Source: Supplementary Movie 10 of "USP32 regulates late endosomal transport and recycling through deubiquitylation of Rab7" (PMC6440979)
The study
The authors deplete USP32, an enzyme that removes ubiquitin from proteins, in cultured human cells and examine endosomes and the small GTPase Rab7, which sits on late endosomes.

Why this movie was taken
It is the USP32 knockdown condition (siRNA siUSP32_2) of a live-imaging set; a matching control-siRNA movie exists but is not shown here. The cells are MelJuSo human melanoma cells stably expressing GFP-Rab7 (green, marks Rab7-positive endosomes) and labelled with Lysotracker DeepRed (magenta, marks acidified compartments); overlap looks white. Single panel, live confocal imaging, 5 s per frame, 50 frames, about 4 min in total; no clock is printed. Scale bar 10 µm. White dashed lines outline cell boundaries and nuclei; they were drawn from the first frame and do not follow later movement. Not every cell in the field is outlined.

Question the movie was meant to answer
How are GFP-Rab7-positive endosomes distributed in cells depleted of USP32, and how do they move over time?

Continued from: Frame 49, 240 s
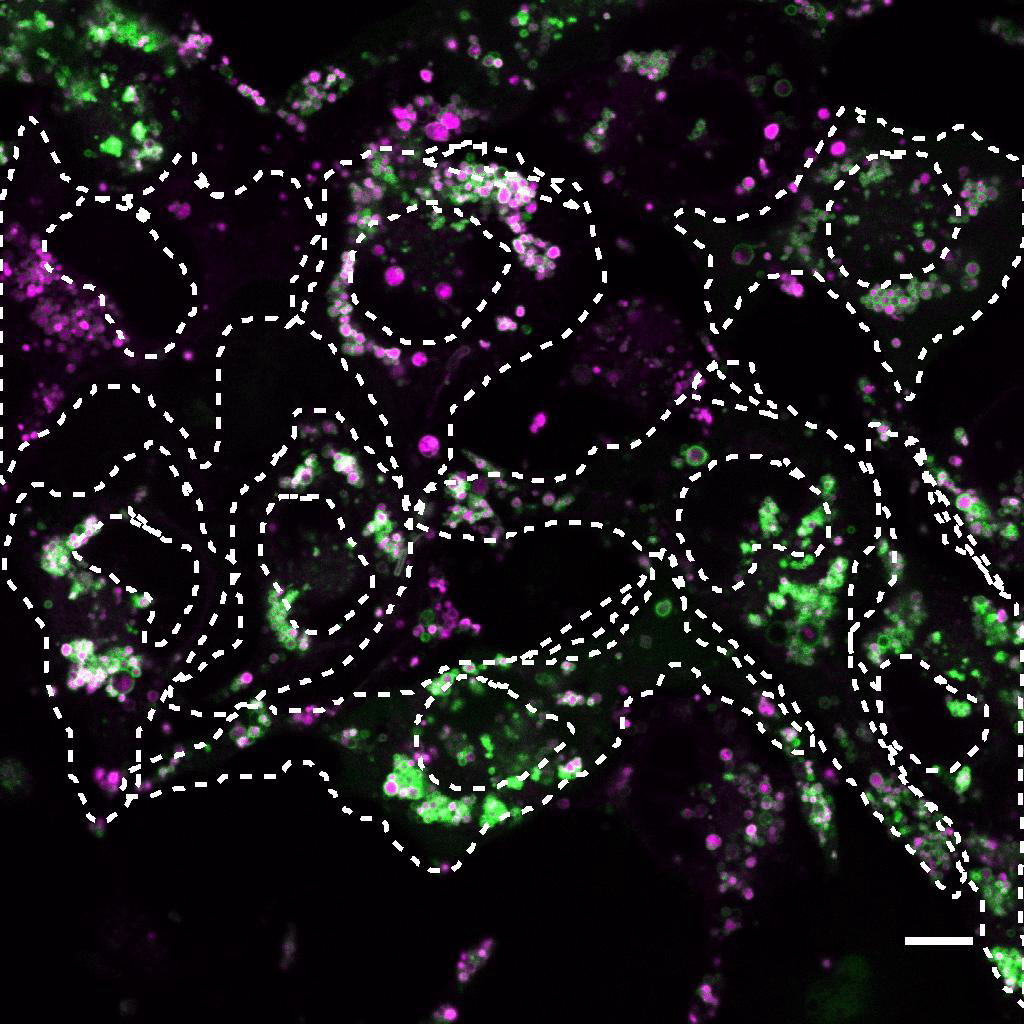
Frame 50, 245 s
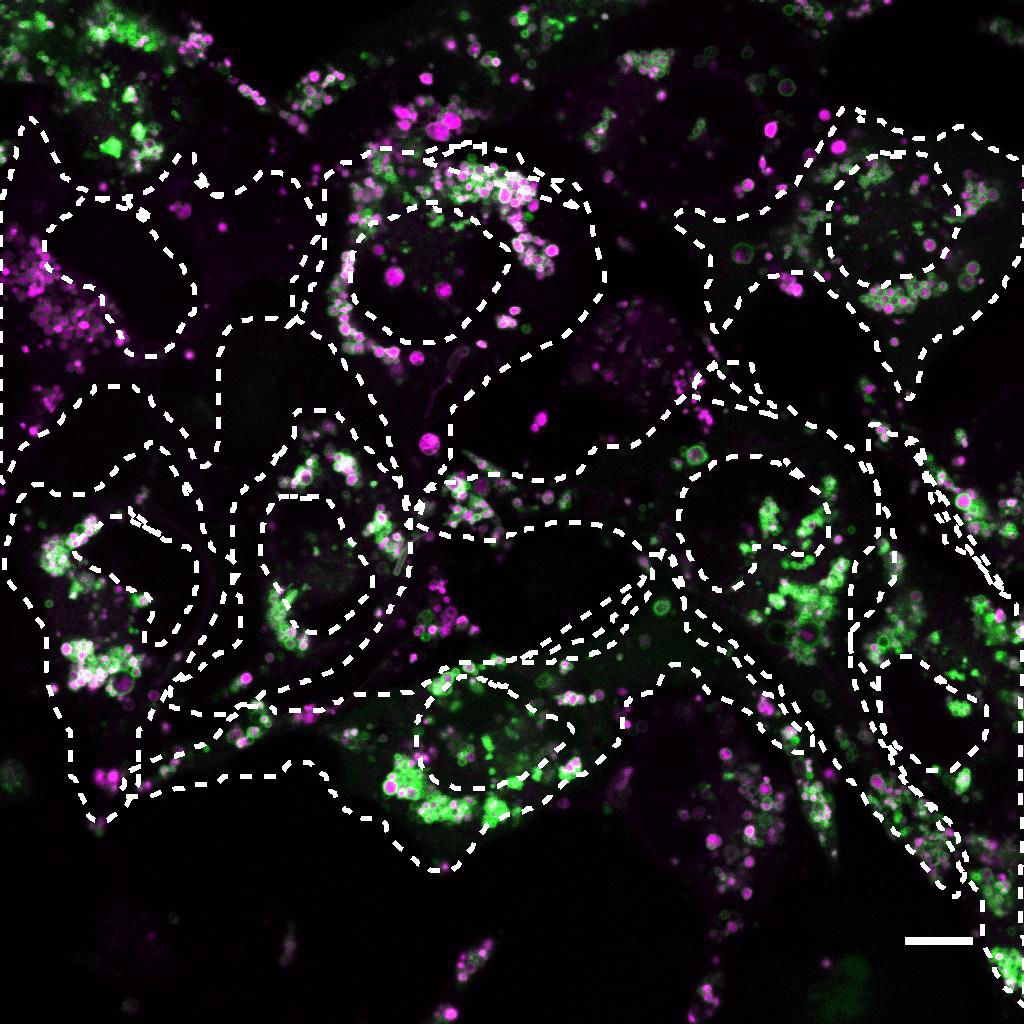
The late endosomes and lysosomes stay confined through this last 5 s, with no visible fusion, cluster dispersal or long run. In other cells a motor-driven vesicle can travel several micrometres in this time, but here the Rab7-coated clusters and most free vesicles move well under 1 µm.

The acidified pair still closes on its group by a further 0.7 µm or less, and an acidified vesicle just below the ringed nucleus shifts by less than 1 µm. Random jostling could do that as easily as a short motor pull. The large Rab7-ringed vesicle above its nucleus keeps its small rim buds and its smaller Rab7-positive companion beside it, so the two may be tethered.

A dim, looped structure with a thin tail persists below the ringed nucleus. The tail kinks within these 5 s, so it is flexible, and it carries Lysotracker signal, which favours a tubular lysosome over a fixed fibre; a membrane fold is not excluded.

The small steps of the earlier intervals therefore remain exceptions within a largely stationary population.

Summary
GTP-bound Rab7 on late endosomes recruits effectors. From other work, RILP recruits dynein for inward travel, with ORP1L gating that step by cholesterol (PMC4906411), and FYCO1 recruits kinesin for outward travel, so vesicle position reflects a balance of motors and tethers. At 0 s, most Rab7-rich melanoma cells hold these organelles in clusters or arcs around the nucleus, many with Lysotracker-positive lumens, and fewer vesicles lie in outer regions and extensions. An acidified vesicle runs about 4 µm outward within 35 s. From 30 to 90 s another travels about 8 µm along an acidified row into a small group, passing a doublet going the other way. Later motion is mostly short steps: one acidified vesicle moves about 2 µm between 180 and 195 s, and a pair closes 2-3 µm on its group from 215 s. A large Rab7-ringed vesicle extends tubules at 100 s and at 155-165 s, both without a visible release. The lower crescent slides about 3 µm as a unit. No cluster disperses, and Rab7 rims and acidity persist, so net redistribution is small.

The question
The distribution is clear: in most strongly Rab7-positive cells the endosomes are perinuclear, in clumps, arcs or rings, with a minority in extensions, at 0, 65, 135, 205 and 245 s. The study's control cells are also perinuclear, usually with one dense patch, so perinuclear position alone does not mark USP32 loss. Motion is slow. For isolated vesicles the median shift in 5 s is about 0.15-0.2 µm here and about 0.3 µm in the control movie, and about 1-3% move over 1 µm in 5 s against about 9-18%. Runs therefore look rarer after depletion. This compares one field per condition, in a single focal plane, with different cell density and reporter level; replicates and USP32 rescue are needed before the difference is assigned to USP32.

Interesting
1. The large ringed vesicle, with a rim about 2.5 µm across, buds repeatedly and twice extends a roughly 2 µm tubule that is gone or back to a stub 5 s later. Tubules may form but fail to release carriers, or scission may fall between frames. The tubules are clear, their fate is not. Faster imaging with retromer or cargo labels would tell. Its lumen holds Lysotracker, well above background though weaker than in many small vesicles. Control cells also have large rings, so size alone says little.

2. A straight, Rab7-positive process beside a lateral cluster lasts all four minutes and tilts as the cluster moves. In the study's zoomed clips, a Rab7 tubule in USP32-depleted cells also lasts for minutes, while control tubules look brief. A stalled tubule is plausible, a cell-edge fold possible; my confidence is moderate. A plasma-membrane marker would distinguish them.

3. The lower crescent shifts about 3 µm with its members in order, mostly before 135 s. Vesicles over the nucleus shift almost as far, while one at the cell margin stays still, so the nucleus and its surroundings probably move together. A nuclear label would confirm it.

4. A Lysotracker-positive thread with a loop, below the ringed nucleus, is present from the first frames and flexes throughout. It may be a tubular lysosome; my confidence is low to moderate. LAMP1 in z-stacks would test it.

